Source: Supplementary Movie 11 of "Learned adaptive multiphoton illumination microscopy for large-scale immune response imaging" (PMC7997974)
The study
The authors train a small neural network to set two-photon laser power at each point from the shape of the sample, and use it to film immune cells in the popliteal lymph node of living, anaesthetised mice after a model vaccination.

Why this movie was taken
It shows cells in vivo 5 h after a footpad injection of LPS (adjuvant) and ovalbumin (antigen), with tracking of dendritic cells. On-screen labels: XCR1 (yellow, Venus in type I conventional dendritic cells), OT1 (green, transferred ovalbumin-specific CD8 T cells), P14 (cyan, transferred LCMV-specific CD8 T cells, a negative control), HEVs (magenta, high endothelial venules, labelled with Meca-79 antibody) and 2nd harmonic (blue, collagen, mainly in the cortex). The first frame is a wide view (scale bar 200 µm), the last a closer view (70 µm) with a clock at 57 min. Volumes are stitched from neighbouring Z-stacks, so seams can show. Thin cyan lines in the last frame look like tracks; which cells they follow is unsure. The time step is not stated.

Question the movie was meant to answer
How are the dendritic cells arranged and how do they move at this stage of the response?

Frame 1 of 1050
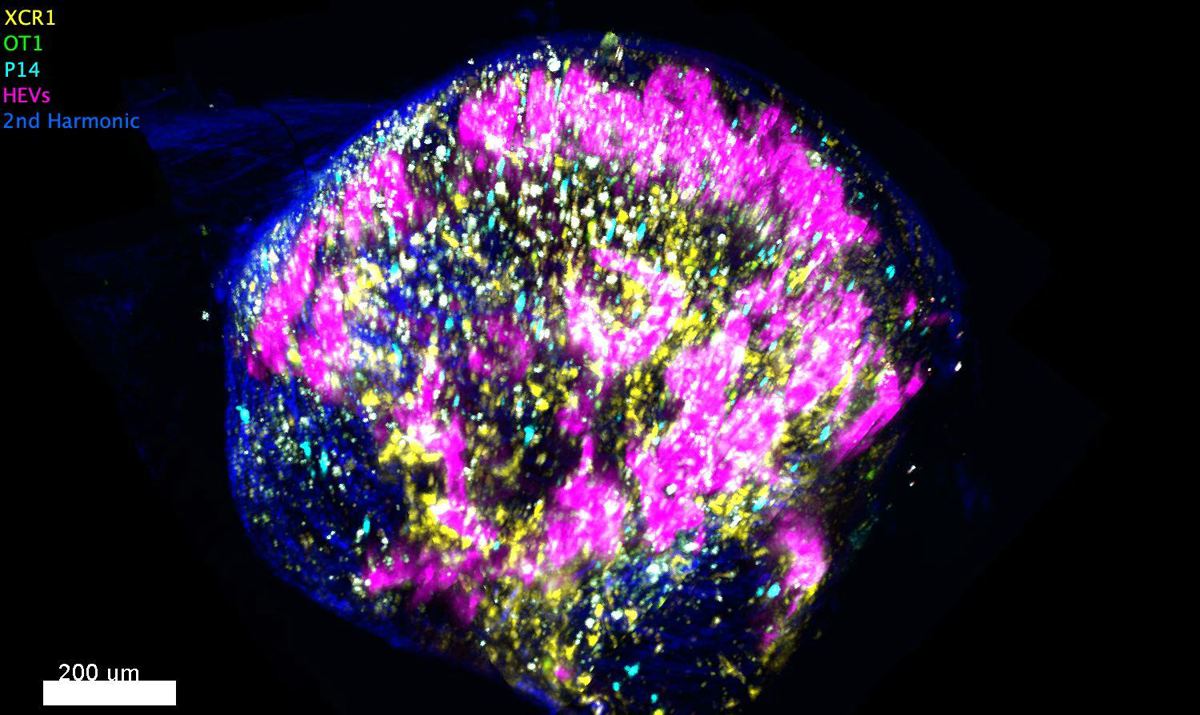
This is a popliteal lymph node draining a footpad injected with LPS and ovalbumin 5 h earlier. Naive lymphocytes normally enter such nodes from blood through high endothelial venules (HEVs), whose Meca-79-binding sugars capture them, then crawl through the T-cell zone scanning dendritic cells. XCR1+ type I dendritic cells specialise in cross-presenting antigen to CD8 T cells. Here OT1 cells can recognise ovalbumin peptide, while P14 cells share the environment but lack their antigen. The experiment asks how LPS and antigen have arranged the dendritic cells, and how they move.

The node, roughly 1.1 mm across, is bounded by capsular and cortical collagen. HEVs occupy broad arcs and branches inside it, probably merged by projection through depth. XCR1+ cells are unevenly spread, packing into dense patches between and beside HEVs and thinning out in some collagen-rich cortex. That would put them near arriving T cells, though projected overlap does not prove contact. P14 cells lie scattered, some elongated, as expected of crawling lymphocytes. OT1 cells are hard to pick out, and many cells bright in several channels cannot be assigned; some may be autofluorescent macrophages. Whether the patches formed in response to LPS, and whether their cells are moving, one frame cannot show.

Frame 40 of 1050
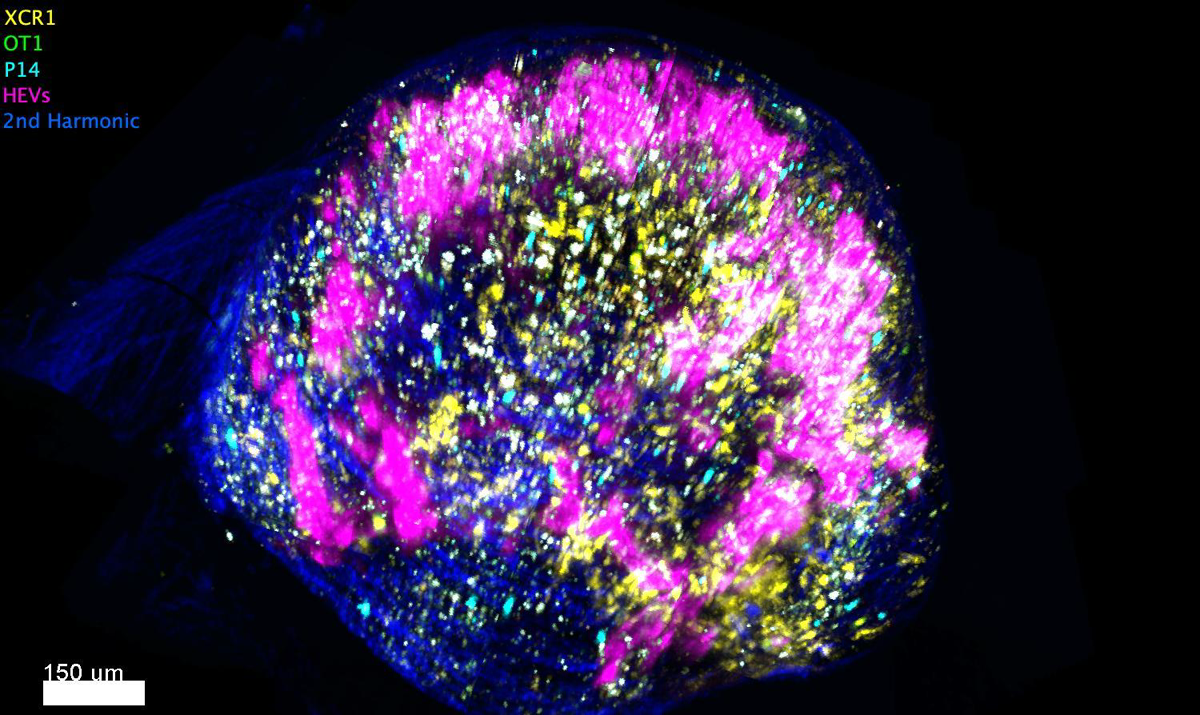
The node itself shows no resolvable response over this interval. Its cells, vessels and capsule shift together as the view of the volume turns, so cell crawling cannot be separated from the turn.

The new angle does clarify the vascular layout. On one flank, overlapping HEVs separate into two elongated segments with a gap between them, while the central ring of HEVs folds into the neighbouring mass, supporting the idea that some broad HEV areas are vessels at different depths. XCR1+ dendritic cells still form patches beside HEVs from this angle, including the patch near the paired segments and another around a branch closer to the capsule. That makes real proximity more likely, but not contact. Such placement could expose T cells to antigen soon after entry.

One correction: P14 cells, XCR1+ cells and HEV texture are often stretched in the same direction, so the elongation I linked to crawling is probably mostly blur along the imaging depth.

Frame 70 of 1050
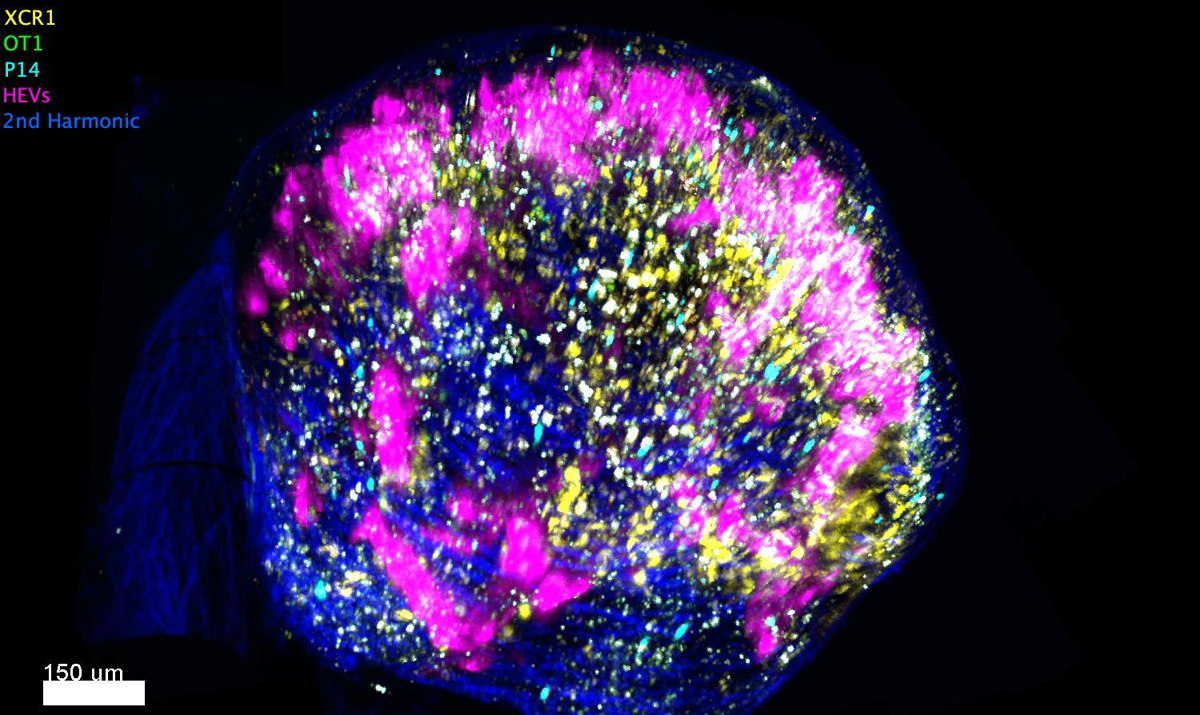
The node still shows no response of its own: its cells and vessels keep the same neighbours while the view turns. One P14 cell, for example, stays beside the same small cluster of bright cells, although crawling T cells in other nodes usually cover several micrometres a minute. The turn therefore probably shows a single time point, so this stability says nothing about whether cells have arrested.

The HEVs look more like a branching network from here. One of the paired segments resolves into a rounded part and a wedge-shaped part, with thinner Meca-79-labelled pieces between the pair, probably side branches. A compact XCR1+ cluster remains beside this vessel through the turn, strengthening the case for real proximity. The larger XCR1+ patch now lies mostly between its HEV and the capsule, suggesting these dendritic cells occupy an outer zone as well as deeper tissue. There they could meet lymph-borne ovalbumin early, though antigen uptake is not visible.

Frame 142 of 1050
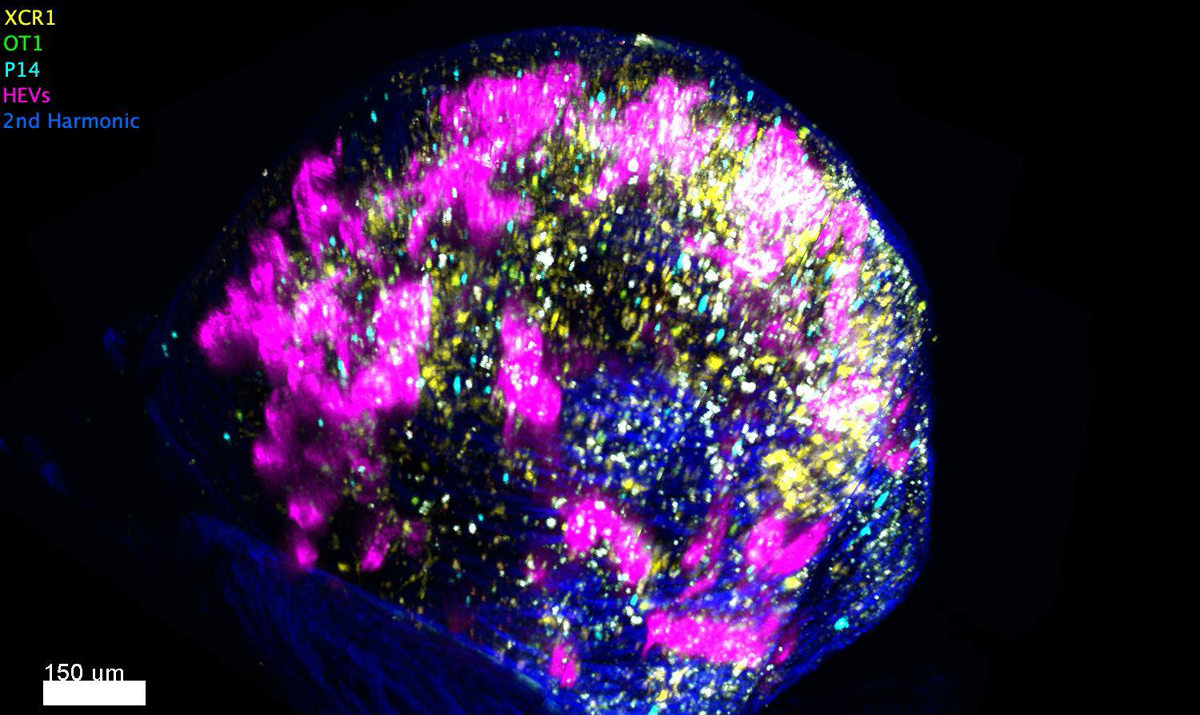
The node still shows no response of its own: cells, vessels and capsule keep their order as the view turns further, so cell motility remains untested.

The turn does expose an uneven tissue organisation. A flank between the large HEV mass and the capsule now opens up, and it holds few XCR1+ or P14 cells and little Meca-79 signal. It could be a B-cell follicle, since HEVs, T cells and these dendritic cells are usually sparse there, but no B-cell marker is shown, and signal lost at depth could also leave it dim. XCR1+ cells instead remain dense in the interior bordered by HEVs and along the opposite outer flank.

The compact XCR1+ cluster still adjoins the rounded and wedge-shaped HEV pieces, so its proximity holds across a wide range of angles. That would favour early scanning by newly arrived T cells, although no entry or contact is resolved. Several P14 cells overlap the HEV mass, but they could lie at other depths.

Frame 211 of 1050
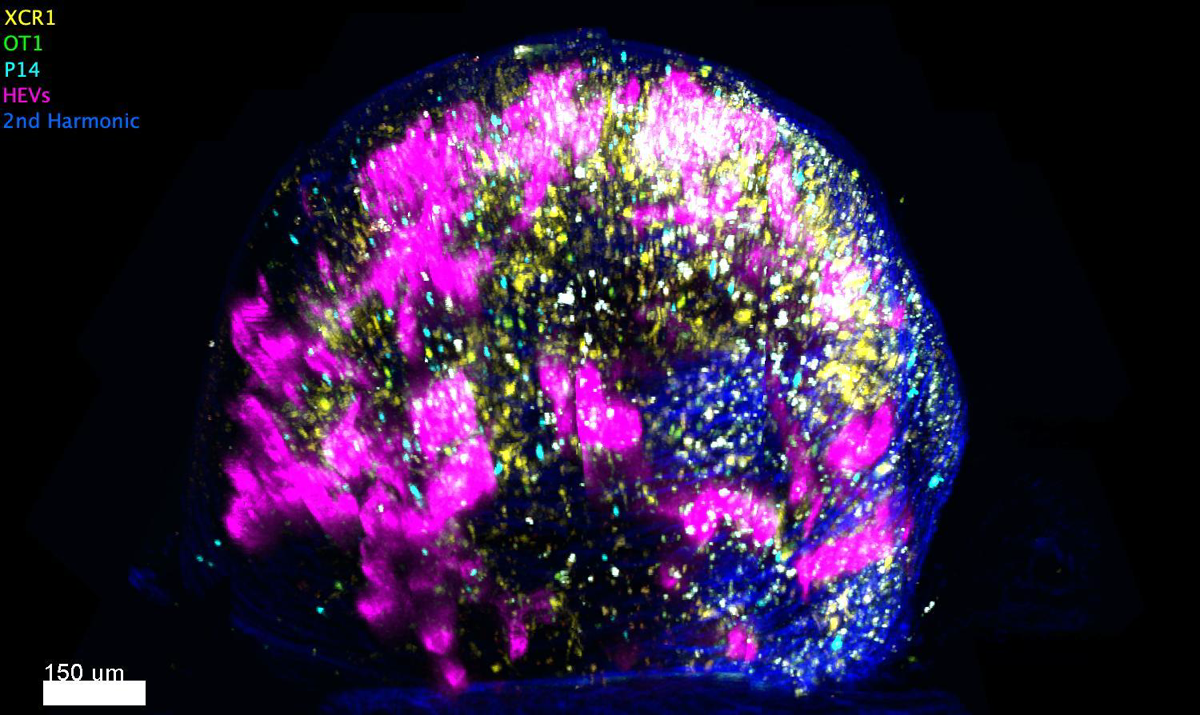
The node still shows no response of its own: cells and vessels keep their neighbours through the turn, so dendritic cell motility remains untested.

The turn does open the large HEV mass into separate lobes, and the tissue between them holds many XCR1+ dendritic cells mixed with P14 cells and some small cells that now read as OT1. This corridor is probably T-cell zone, where lymphocytes leaving HEVs would meet cross-presenting dendritic cells. OT1 and P14 cells sharing it suggests that entry and early positioning do not depend on antigen; recognition would show later, as OT1 cells slowing or clustering. A few P14 cells also lie between the HEVs and capsule, where XCR1+ cells are sparser.

The central HEV now appears split, but the thin, straight gap could be a stitching seam. Meca-79 signal fades gradually into the dim flank I suggested might be a follicle, making signal loss at depth at least as likely.

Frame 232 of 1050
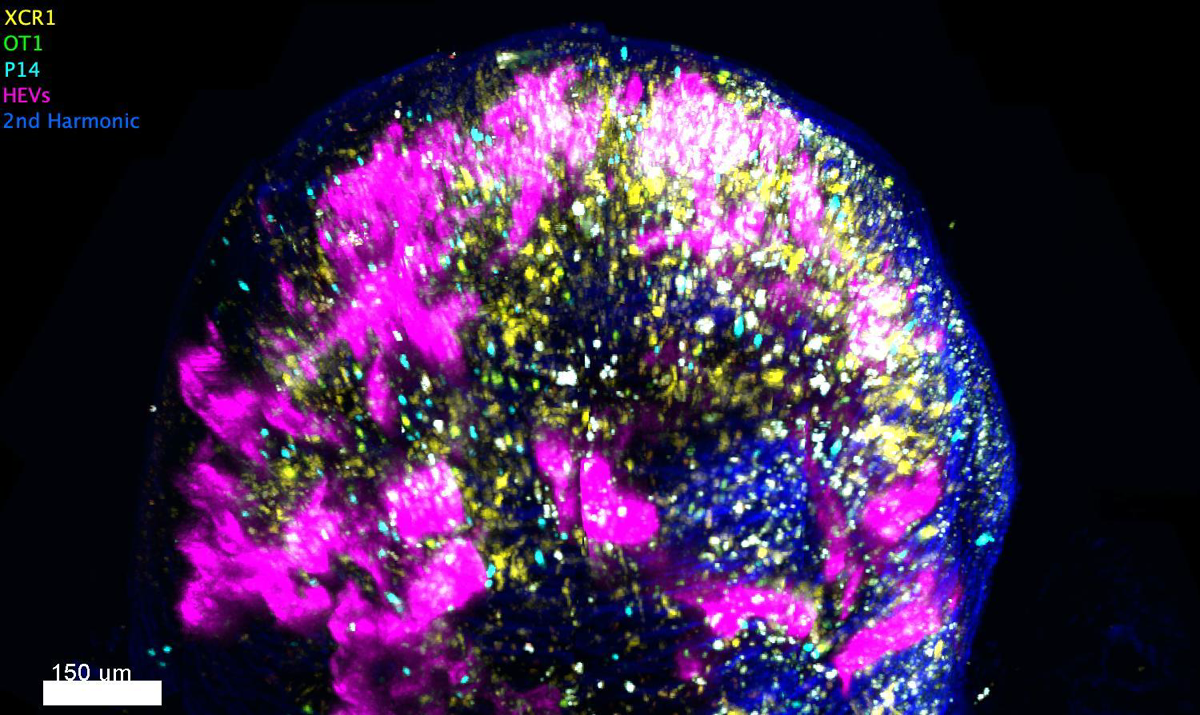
The node again shows no response of its own. The view moves closer and turns slightly, but cells keep their neighbours: a P14 cell at the edge of a lower HEV lobe stays beside the same XCR1+ cells throughout. Dendritic cell motility is still untested.

The closer view shows the tissue between HEV lobes more clearly. A few OT1 cells lie singly among P14 and XCR1+ cells, with no obvious OT1 clusters around dendritic cells. That fits a search phase before stable priming contacts, but so few identifiable OT1 cells cannot rule out engagement.

Cells bright in several channels are common in the collagen-rich patch beside the central HEV and along the capsule, where clearly XCR1+ cells are fewer. Macrophages near the capsule would fit, though bleed-through remains possible.

One caution on my earlier lobes: two have straight, blocky edges, so stitching probably shaped some of the apparent gaps.

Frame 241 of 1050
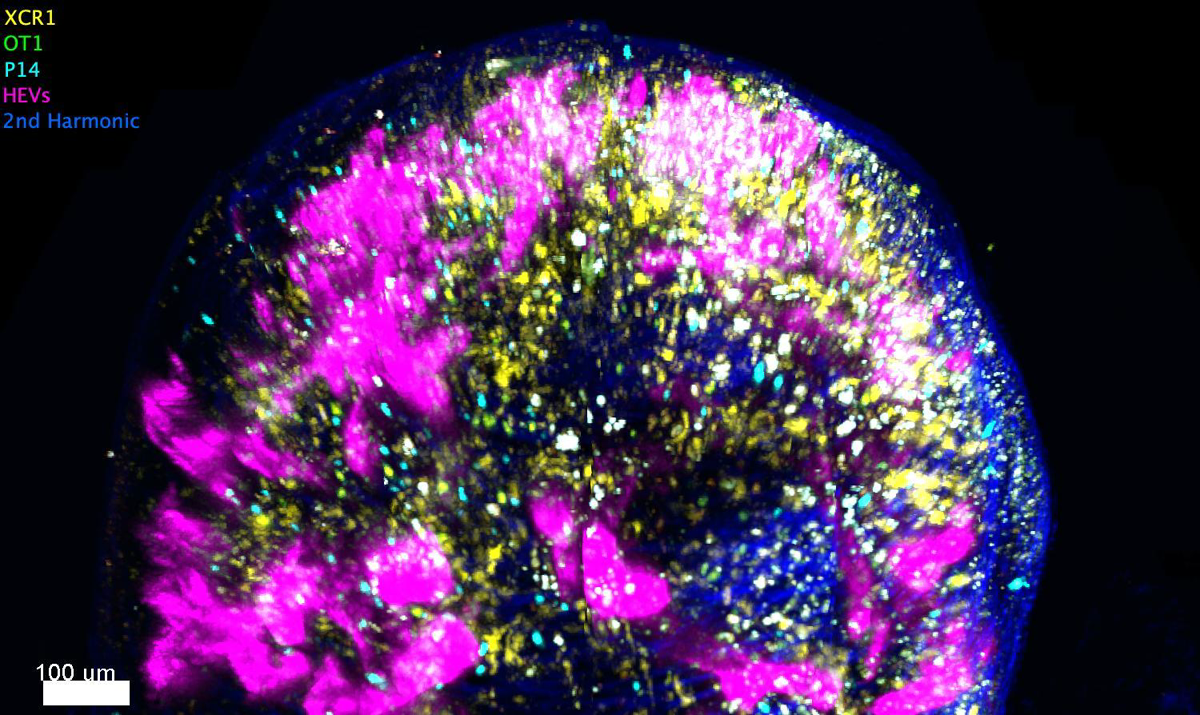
The node shows no response of its own here. The view closes in, and the cells spread apart together without changing neighbours, so dendritic cell motility is still untested.

The closer view does refine the picture of T-cell search. In the corridor between HEV lobes, four or five probable OT1 cells form a short, loose row beside a dense XCR1+ patch, so my earlier description of OT1 cells as lying only singly was too strong. A P14 cell sits next to this row, and more P14 cells mix with OT1 cells along a slender HEV nearby. Because P14 cells lack their antigen, this mixing suggests that shared entry routes and T-zone guidance cues, rather than ovalbumin recognition, could bring these cells together. Early OT1 engagement with dendritic cells remains possible, but recognition would have to show as OT1 cells slowing or lingering while P14 cells move on. Some OT1 identities also remain tentative because their signal blends with XCR1-Venus.

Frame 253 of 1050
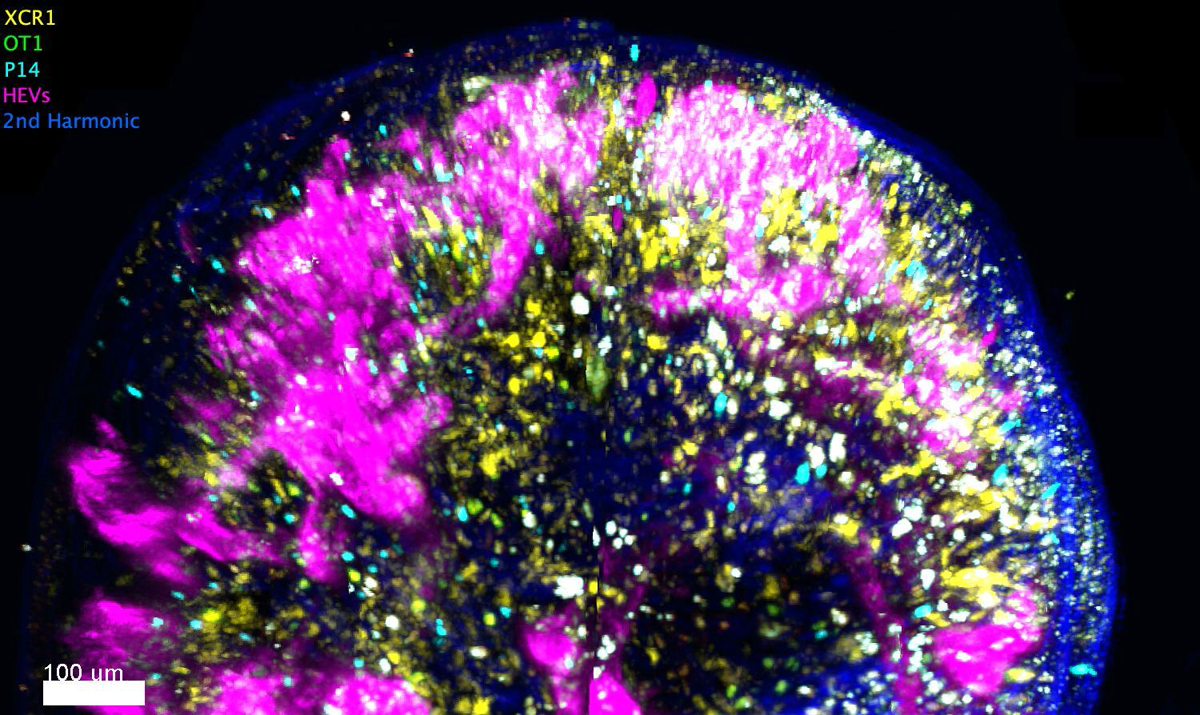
The node shows no response of its own here. The view closes in and tilts while cells keep their neighbours, with the P14 cells beside the slender HEV holding the same order, so dendritic cell motility is still untested.

The tilt does suggest that this slender HEV joins the large HEV mass through a thin stalk, making it probably a side branch rather than an isolated vessel. Between it and the neighbouring HEVs, a small pocket of tissue holds XCR1+ cells and several probable OT1 cells, with P14 cells close by. In such a pocket, T cells leaving the vessel would have only tens of micrometres to crawl before meeting a cross-presenting dendritic cell, although depth overlap could exaggerate the closeness.

On the opposite flank, larger XCR1+ cells lie mostly inside a layer of small, multichannel cells along the collagen-rich capsule. This layering fits dendritic cells deep to capsule-associated macrophages, but capsule autofluorescence could also contribute.

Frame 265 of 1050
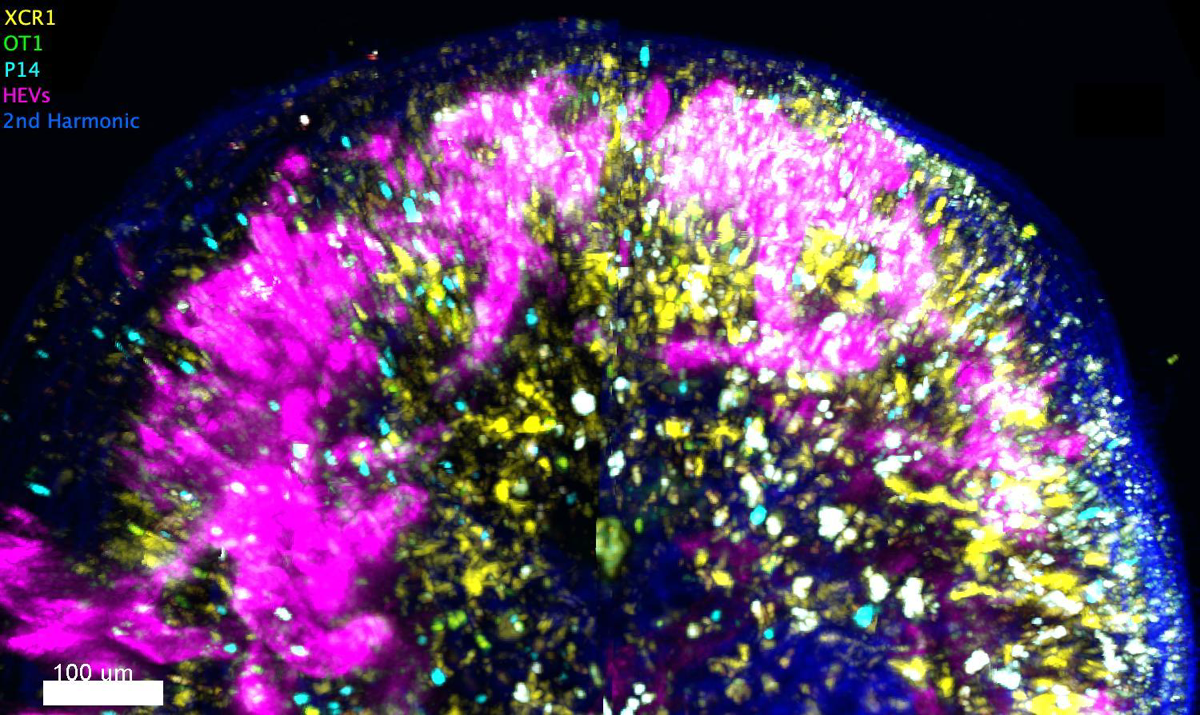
The node shows no response of its own here: the view closes in and tilts, and cells keep their neighbours, so dendritic cell motility is still untested.

The tilt weakens my last distance estimate. The tissue pocket holding XCR1+ and probable OT1 cells narrows as the large HEV mass slides across it, so vessel and pocket lie at least partly at different depths, and a T cell leaving that HEV might crawl further than I suggested.

On the opposite side, a compact XCR1+ cluster stays ringed by Meca-79 signal from one HEV lobe as the angle changes, making it a better candidate for dendritic cells close to a T-cell entry site.

P14 cells flank the large HEV mass on both its capsule and interior sides. Cells without their antigen can therefore occupy both zones, which fits dispersal after entry, though no exit from a vessel is seen.

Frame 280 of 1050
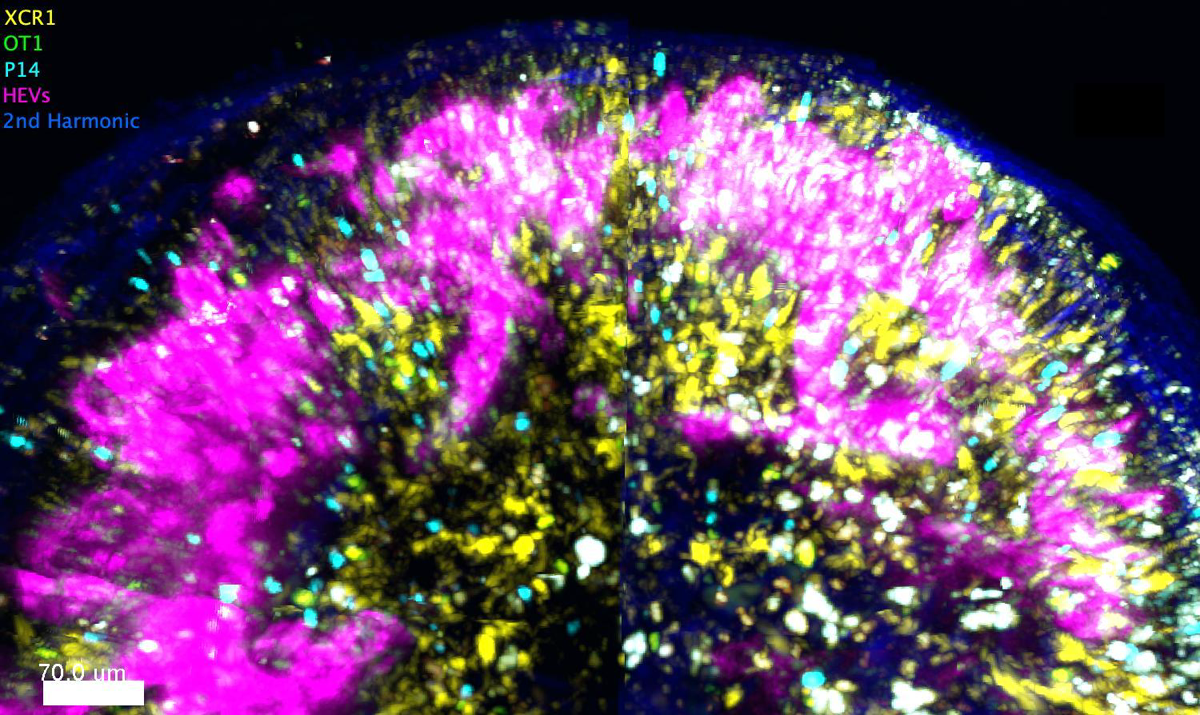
The node shows no response of its own here. The view tilts and closes in while P14 cells along the inner edge of the large HEV mass keep their order, so dendritic cell motility is still untested.

The tilt qualifies my last note: the compact XCR1+ cluster is not fully ringed by HEV. Meca-79 signal still borders its interior side and most of its top and base, but the side toward the capsule opens into tissue with more XCR1+ cells and several P14 cells. The cluster probably lies in a vessel-lined bay continuous with the outer zone, where T cells and dendritic cells could move in and out.

On the opposite flank, a dim strip widens between the large HEV mass and a loose band of P14, probable OT1 and XCR1+ cells. These cells may therefore sit further from this vessel than their overlap suggested, although signal loss beneath the HEV could also darken the strip.

